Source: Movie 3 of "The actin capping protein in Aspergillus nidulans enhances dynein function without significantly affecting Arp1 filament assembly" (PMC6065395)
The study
The authors delete capA, the gene for the alpha subunit of the actin capping protein, in this filamentous fungus and test what happens to processes that depend on the microtubule motor dynein and its partner complex dynactin. In these hyphae, kinesin-3 carries early endosomes toward the hyphal tip and dynein carries them away from it.

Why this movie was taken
It is the ∆capA member of a set of three; the others show a wild-type strain and a mutant lacking the dynactin subunit p25. The living hypha carries TagGFP2-RabA, expressed from the endogenous rabA promoter, which labels early endosomes (bright in this single greyscale channel). Cells were grown overnight in minimal medium with glycerol and filmed at 37 °C by widefield fluorescence. There are 30 frames, with 0.1 s exposure and a stated 0.3 s interval between frames; playback is sped up 10-fold. No clock, scale bar or labels are printed.

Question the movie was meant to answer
Where are early endosomes in a hypha without CapA, and do they move, in which directions and how fast?

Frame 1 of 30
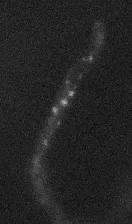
This hypha spreads its early endosomes along its length instead of piling them up at the apex. RabA, the fungal Rab5 homologue, marks these organelles: about ten TagGFP2-RabA puncta of uneven brightness lie behind the tip, while the apex, presumably the rounded free end, holds only diffuse signal. That haze, which continues down the hypha, is probably RabA in the cytosol plus out-of-focus endosomes.

From other work, microtubules near a hyphal tip mostly point their plus ends toward it. Kinesin-3 carries endosomes tipward, and dynein, linked to them through dynactin and a Hook adaptor, brings them back. When dynein or its cargo link fails, kinesin-3 still delivers and endosomes collect at the tip. Capping protein caps actin filament barbed ends and also the barbed end of dynactin's Arp1 mini-filament, so losing CapA could destabilise dynactin and block the return trip.

The missing apical cluster argues against a complete dynein block, though it would also be absent if tipward delivery had failed. Three bright puncta sit close together in the subapical region and could be larger endosomes, small clusters or simply vesicles in focus. One frame cannot reveal motion, so the next ones must show whether endosomes run both ways.

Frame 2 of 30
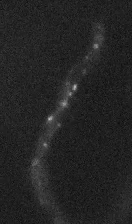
Early endosomes appear to be moving both ways in this ∆capA hypha, as expected if kinesin-3 and dynein are both pulling. The bright punctum just behind the apex is best matched to one about a hyphal width nearer the tip. One of the three bright subapical endosomes also seems to have advanced, leaving a dimmer punctum near its old place, perhaps a separate vesicle; its image is drawn out along the hypha, as if it travelled during the exposure. The rearmost of the three has probably moved away from the tip, the direction driven by dynein. The middle one barely shifted, so it may be paused or not engaged with a motor.

If these matches hold, dynein-dynactin still works to some degree without CapA, but one step cannot show a sustained run. Speed is uncertain: for a hypha 2–3 µm wide, the longest jump in 0.3 s would exceed the few µm/s expected for these motors, so that match, the assumed width or the nominal interval could be wrong. No cluster has formed at the apex.

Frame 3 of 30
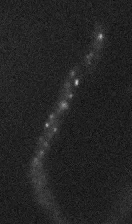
Early endosomes keep travelling both ways in this ∆capA hypha, and some now do so over two successive steps, which favours motor-driven runs over random jitter. The leading endosome has advanced again and is now close behind the apex, and a bright subapical one has also moved tipward, presumably on kinesin-3. Farther back, the bright two-lobed punctum has resolved into two spots. One stays near the old position while the other lies farther from the tip, more likely two overlapping endosomes parting than a fission. A neighbour on the opposite side of the hypha has also shifted away from the tip, as dynein would carry it.

The broad middle signal and the small punctum just ahead of it barely moved, so paused endosomes coexist with mobile ones. That small punctum, left behind last time, does look like a separate vesicle. The leading endosome's step still seems fast for these motors, while the shorter steps are more plausible. The next frames must show whether it turns back.

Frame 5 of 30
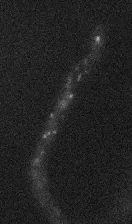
Without CapA, this hypha still carries endosomes away from the tip. The clearest case is the bright subapical endosome near one side wall, which moved rearward over two successive steps, a longer one then a shorter one. It now lies in a row with two others across the hypha, probably a chance meeting, since one neighbour was already almost stationary there. The rearward run is best explained by dynein, with the shorter step perhaps a slowdown or pause.

Nearer the tip, the bright endosome that had been advancing stepped back, which suggests reversal. Its later path is uncertain: it may have joined the brightened punctum behind it or become the streak ahead, whose elongation along the hypha would fit motion blur during exposure.

The leading endosome reached the apex, then left an empty tip, and a punctum as bright as it had been on the approach now lies behind. It may have turned back, which would be a dynein-driven return from very near the tip by somewhat less than a hyphal width. A dim endosome trailing at that place could instead have brightened in focus while the leader faded. The apex has gained no lasting cluster, and the broad middle signal stays put.

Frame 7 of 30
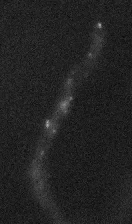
Kinesin-3 is probably delivering an early endosome to the extreme apex of this ∆capA hypha. The bright punctum just behind the tip made one long step forward, then a much shorter one, and now sits at the very end, as expected if its microtubule track runs out there. A single arrival is not a dynein-type pile-up; the test is whether it leaves. The first step, nearly a hyphal width, again looks fast for a 0.3 s interval.

Farther back, two endosomes along the same side wall converged into a bright two-lobed spot: one stepped tipward twice, while the other moved away from the tip in smaller steps. They are probably meeting, without evidence of fusion. The tipward one may be the earlier rearward runner reversing, but it could be its neighbour from the three-endosome row, since only two puncta remained traceable.

Their partner by the opposite wall and the broad middle signal barely moved, so paused and mobile endosomes still coexist.

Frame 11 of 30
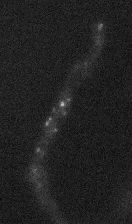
Dynein is probably still driving sustained runs away from the tip in this ∆capA hypha. The two endosomes that met along one side wall overlapped and then parted. The rear one kept going away from the tip for three steps (short, about a hyphal width, short), while the other moved tipward. This separation supports a passing encounter over a lasting fusion. The second endosome's later path is unclear: it may have turned back, or small puncta ahead of it may have moved rearward to form the present pair.

A dim punctum just ahead of the middle signal appears to make two similar tipward steps, consistent with kinesin-3, before becoming untraceable. The endosome at the apex has stayed, slightly dimmer now, perhaps waiting to engage dynein, but no crowd has joined it. The middle signal sharpened into a compact punctum without travelling, probably through focus. Movement is therefore bidirectional, though the longest step still looks fast for a 0.3 s interval.

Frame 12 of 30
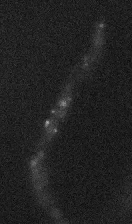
Dynein may still be carrying the rearward runner, but its track is now less certain. The compact endosome farthest behind the tip has left its place, and a blurred signal lies about a hyphal width farther back, near the bend. That fits a fourth step away from the tip, with the endosome drifting out of focus. A dim endosome from farther back moving a shorter distance tipward would give the same picture, so this step adds little to the speed estimate.

Along the side wall, the two-endosome pair now appears as one bright, elongated spot, with a separate punctum ahead. Either the front member ran tipward, presumably on kinesin-3, or it closed up on its neighbour while the faint punctum ahead sharpened after a small shift. Their partner by the opposite wall stayed put, apparently paused.

The apical endosome remains, dimmer still. Neither departure nor accumulation is visible at the tip, so dynein-driven return from the extreme apex is still untested.

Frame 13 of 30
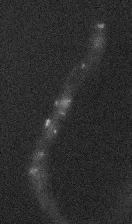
Dynein probably is still carrying the rearward runner. The blurred endosome near the bend moved about half a hyphal width farther from the tip, which favours a continuing run over the alternative of a dim endosome coming tipward, although its blur still weakens its identity. This step is shorter than the earlier jumps.

Along the side wall, the punctum ahead of the bright pair advanced by somewhat more than half a hyphal width and now lies beside the middle signal. If it left the pair one frame earlier, it has made two similar tipward steps, as expected for kinesin-3. A small punctum that appeared by the opposite wall leaves another match possible. The elongated spot and its opposite partner stayed put, so pausing and movement still coexist.

The apical endosome stayed. Its apparent brightening is partly a rise in background across the whole field; the remaining gain is modest and the spot is only slightly broader across the tip, so a refocus is as likely as a second arrival. No departure is visible, and two spots would not make a pile-up.

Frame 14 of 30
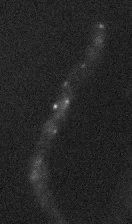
Kinesin-3 is probably carrying endosomes toward the tip along this side wall of the ∆capA hypha. The bright elongated pair has left its place, and a compact punctum of similar brightness lies about a hyphal width closer to the tip. The endosome ahead probably also advanced, by about a third more than that, which would be its third tipward step. Both moving tipward along one wall could mean a shared microtubule, but a stationary front endosome brightening as the pair lost focus remains possible. The pair's single spot may be two endosomes overlapping, or only one of them.

Near the bend, the rearward runner is still visible as a blurred signal and has moved about a third of a hyphal width farther from the tip, so its steps are shortening, as if its dynein run were slowing. A faint punctum and a diffuse signal just ahead of it make the match less than certain.

The opposite partner stayed put. The apical signal is slightly dimmer and narrower again, so the second arrival suggested last time is doubtful, and no pile-up has formed.

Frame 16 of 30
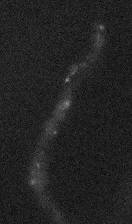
Kinesin-3 is most likely driving a sustained run tipward in this ∆capA hypha. The bright side-wall endosome advanced twice more, each time by nearly a hyphal width, making three similar steps in a row if the previous match holds. Midway it was drawn out along the hypha and looked two-lobed, as motion during the exposure or two endosomes travelling together would produce. The dimmer endosome ahead left its place, and a diffuse signal appeared farther forward, so it may also have advanced out of focus.

Such regular steps make mismatching less likely as the reason for the high apparent speed. A narrower hypha than assumed would bring it closer to known kinesin-3 rates.

Near the bend, the blurred rearward runner crept on in two short steps away from the tip and ends as a clearer spot, so its dynein run is probably slowing to a stop. Another endosome ahead of it sharpened and stayed put. The middle signal and the opposite partner remained paused. The apex briefly showed two spots, reviving the idea of a second arrival there, but only one is clear now and no pile-up has formed.

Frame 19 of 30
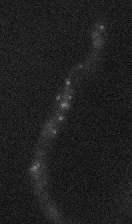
The tipward run along the side wall has ended: the bright endosome stays almost where it arrived, presumably because kinesin-3 has paused or let go. Dynein may then have carried another endosome past it. A sharp punctum just ahead disappeared as the paused endosome brightened, then a new punctum appeared about a hyphal width behind along the same wall while the paused one dimmed again. Overlap during a rearward run explains this sequence, though an exchange of identities or a focus change is also possible.

At the bend, the rearward runner faded where it had slowed, and a bright spot appeared closer to the front endosome, then drifted toward it. The runner may have reversed onto kinesin-3, but a faint punctum already lay near that place for several frames, so a nearly stationary endosome coming into focus is at least as likely. This leaves the earlier rearward run standing.

New puncta around the middle signal barely travelled once visible, so they may be paused endosomes coming into focus. The apical endosome also remains, without a growing cluster, so its return from the extreme tip is still unseen.

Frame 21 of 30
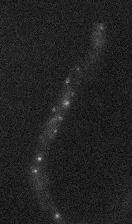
Dynein probably is carrying an endosome away from the tip along the side wall. The punctum that appeared behind the paused endosome moved nearly another hyphal width rearward, then almost stopped. The paused endosome remained in place, with its brightness back near the level it had before its brief brightening, so this supports the earlier reading that another endosome had passed it. Two successive rearward steps fit a dynein run better than focus change, although the first match is still inferred.

At the bend, the two endosomes parted. The front one hardly moved, then shifted tipward by about a third of a hyphal width, a plausible kinesin-3 speed even at 0.3 s per frame, while its neighbour drifted slightly backward.

Ahead of the paused endosome, a dim punctum seemed to go tipward and then back, perhaps a reversal. An endosome farthest from the tip sharpened from blur, so it need not have travelled. The apical endosome stayed, without a growing cluster.

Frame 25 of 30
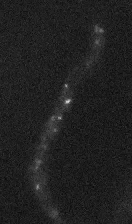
Dynein is most likely driving the clearest rearward run so far in this ∆capA hypha. The endosome that had passed the paused side-wall one, and then almost stopped, set off again along the same wall: it moved away from the tip over three successive steps, two of nearly a hyphal width and then one about half as long. A dim signal fits a fourth, shorter step. It kept its size and passed near-stationary neighbours, including the partner by the opposite wall, which stayed paused throughout, so a focus change or drift of the whole hypha is unlikely. With its earlier steps, this makes one long rearward journey interrupted by a single pause, as if dynein had briefly let go or stalled.

At the bend, the rear endosome also moved rearward, slowly at first and then by somewhat more than half a hyphal width. Its front neighbour dimmed, so the spots now there cannot be matched to it.

At the apex, two spots stayed side by side for three frames, strengthening the case for a second arrival, and a dimmer one lies behind. These few endosomes are not a pile-up, but departure from the extreme tip remains unseen. Dynein evidently still works without CapA, at least farther back.

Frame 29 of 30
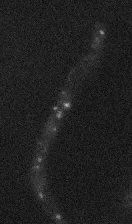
Kinesin-3 and dynein are probably both moving endosomes in this ∆capA hypha. Beyond the bend, the rearward endosome first crept, then moved nearly a hyphal width and a further half width away from the tip, extending its likely dynein run. It came close behind the farthest endosome, and then one lay well tipward while one remained farther back. A reversal of the runner needs the shorter step, about a hyphal width; passing each other would need a considerably longer jump.

Along the wall opposite the bright paused endosome, another emerged from blur and moved rearward in shortening steps, as if its dynein run were ending. Nearer the apex, a dim endosome took two tipward steps of roughly half a hyphal width or less, closer to plausible kinesin-3 speeds. The bright endosomes on the other wall barely shifted.

The apical signals faded, then one compact punctum appeared slightly behind the extreme tip. This could be a dynein-driven departure, but refocusing fits equally well. The apex still has no growing cluster, so capping protein is probably not essential for dynein-based endosome movement here, although normal efficiency cannot be judged from this hypha.

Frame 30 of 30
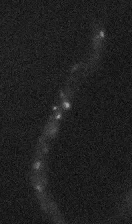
Kinesin-3 is probably still carrying an endosome toward the tip from beyond the bend. The endosome that emerged tipward from the encounter there advanced by about another half hyphal width, so its direction held. The one farthest from the tip disappeared near the edge of the field: dynein may have carried it out of view, or it lost focus. At the bend, two puncta became one broader spot, most simply two endosomes overlapping, with no evidence of fusion.

The bright subapical endosomes barely shifted, so they remain paused or unengaged. The apical one moved back only slightly, too little to count as departure.

Over the movie, endosomes without CapA stay spread along the hypha and move both ways with pauses. The clearest rearward runs argue that dynein-dynactin retains function, and no apical pile-up formed within this short recording. Return from the extreme tip is unproven. Endosomes in mid-run blur along the hypha by about a third of a step, as a 0.1 s exposure in a 0.3 s interval predicts, so speed is limited mainly by the missing scale.

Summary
In *Aspergillus nidulans* hyphae, kinesin-3 carries early endosomes tipward along microtubules, and dynein with dynactin brings them back. Times use the stated 0.3 s interval, which the motion blur of running endosomes supports.

At 0 s, this ∆capA hypha holds about ten TagGFP2-RabA puncta along its length and none clearly at the apex. Endosomes then appear to move both ways, with one clear rearward run by 1.2 s. One endosome reaches the extreme tip by 1.8 s, and signal remains there for most of the recording. Around 3.6–4.5 s, an endosome takes about three similar tipward steps along a side wall, then pauses from about 4.5 s. From 5.4 to 7.2 s, another makes the clearest rearward journey, about three to four hyphal widths with one pause. Several others barely travel.

By 8.7 s, endosomes remain dispersed and the apex holds only one compact punctum. Dynein-dynactin therefore probably still works without CapA, although motors were not imaged and tracks rest on matching puncta between frames.

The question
The movie answers this partly. Location is clear: endosomes are spread along the hypha, with only one or two near the apex and no growing cluster. About 12% of the punctate signal lies at the tip in a typical frame. The same measure gives a steady 84% in the ∆p25 movie, where the apical cluster stays put, and almost none in wild type except while an endosome visits the tip (up to 29%). Endosomes move, and the direction is probably both ways: tipward most convincingly in frames 13–16, rearward in frames 2–5, 9–16 and 19–25. Some stay paused.

Absolute speed is not answered, because there is no scale. Fast endosomes cover up to about one hyphal width per frame, and wild-type endosomes take similar steps (about 11–17 pixels, in a hypha of equal pixel width), so no gross slowing is evident. If the hypha were 2–3 µm wide this would be 7–10 µm/s, well above the mean of about 1.7 µm/s reported for long runs of peroxisomes, which ride on early endosomes (PMC9882315). Running endosomes blur over about a third of a step, as the stated exposure and interval predict, so a narrower hypha is a likelier explanation than a longer interval. One hypha filmed for under 9 s cannot show normal frequency or efficiency.

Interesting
1. An endosome signal stays at the extreme apex from about 1.8 to 7.2 s. In the wild-type movie, one endosome reached the tip and left within about 1 s. Dynein engagement could be slow without CapA, or successive arrivals could replace one another. The persistence is fairly certain, its cause is not, and one visit per strain is no statistic. Measure apical dwell times in many hyphae, imaging dynein and RabA together.

2. One subapical place is bright in nearly every frame, and an endosome about two hyphal widths behind it stays put from about 1.5 s to the end, while others pass. These could be tethered, motor-free or maturing endosomes. I am moderately sure of the stationary sites, but not that one endosome occupies each throughout. Photobleach them and watch for recovery, adding a Rab7 marker and the Hook adaptor.

3. Endosomes meet, overlap and separate (around frames 7–11 and 17–19), suggesting passing on separate tracks more than lasting fusion. Confidence is low to moderate, since identities could be exchanged. Photoconvert single endosomes and image them with labelled microtubules, faster and in several focal planes.

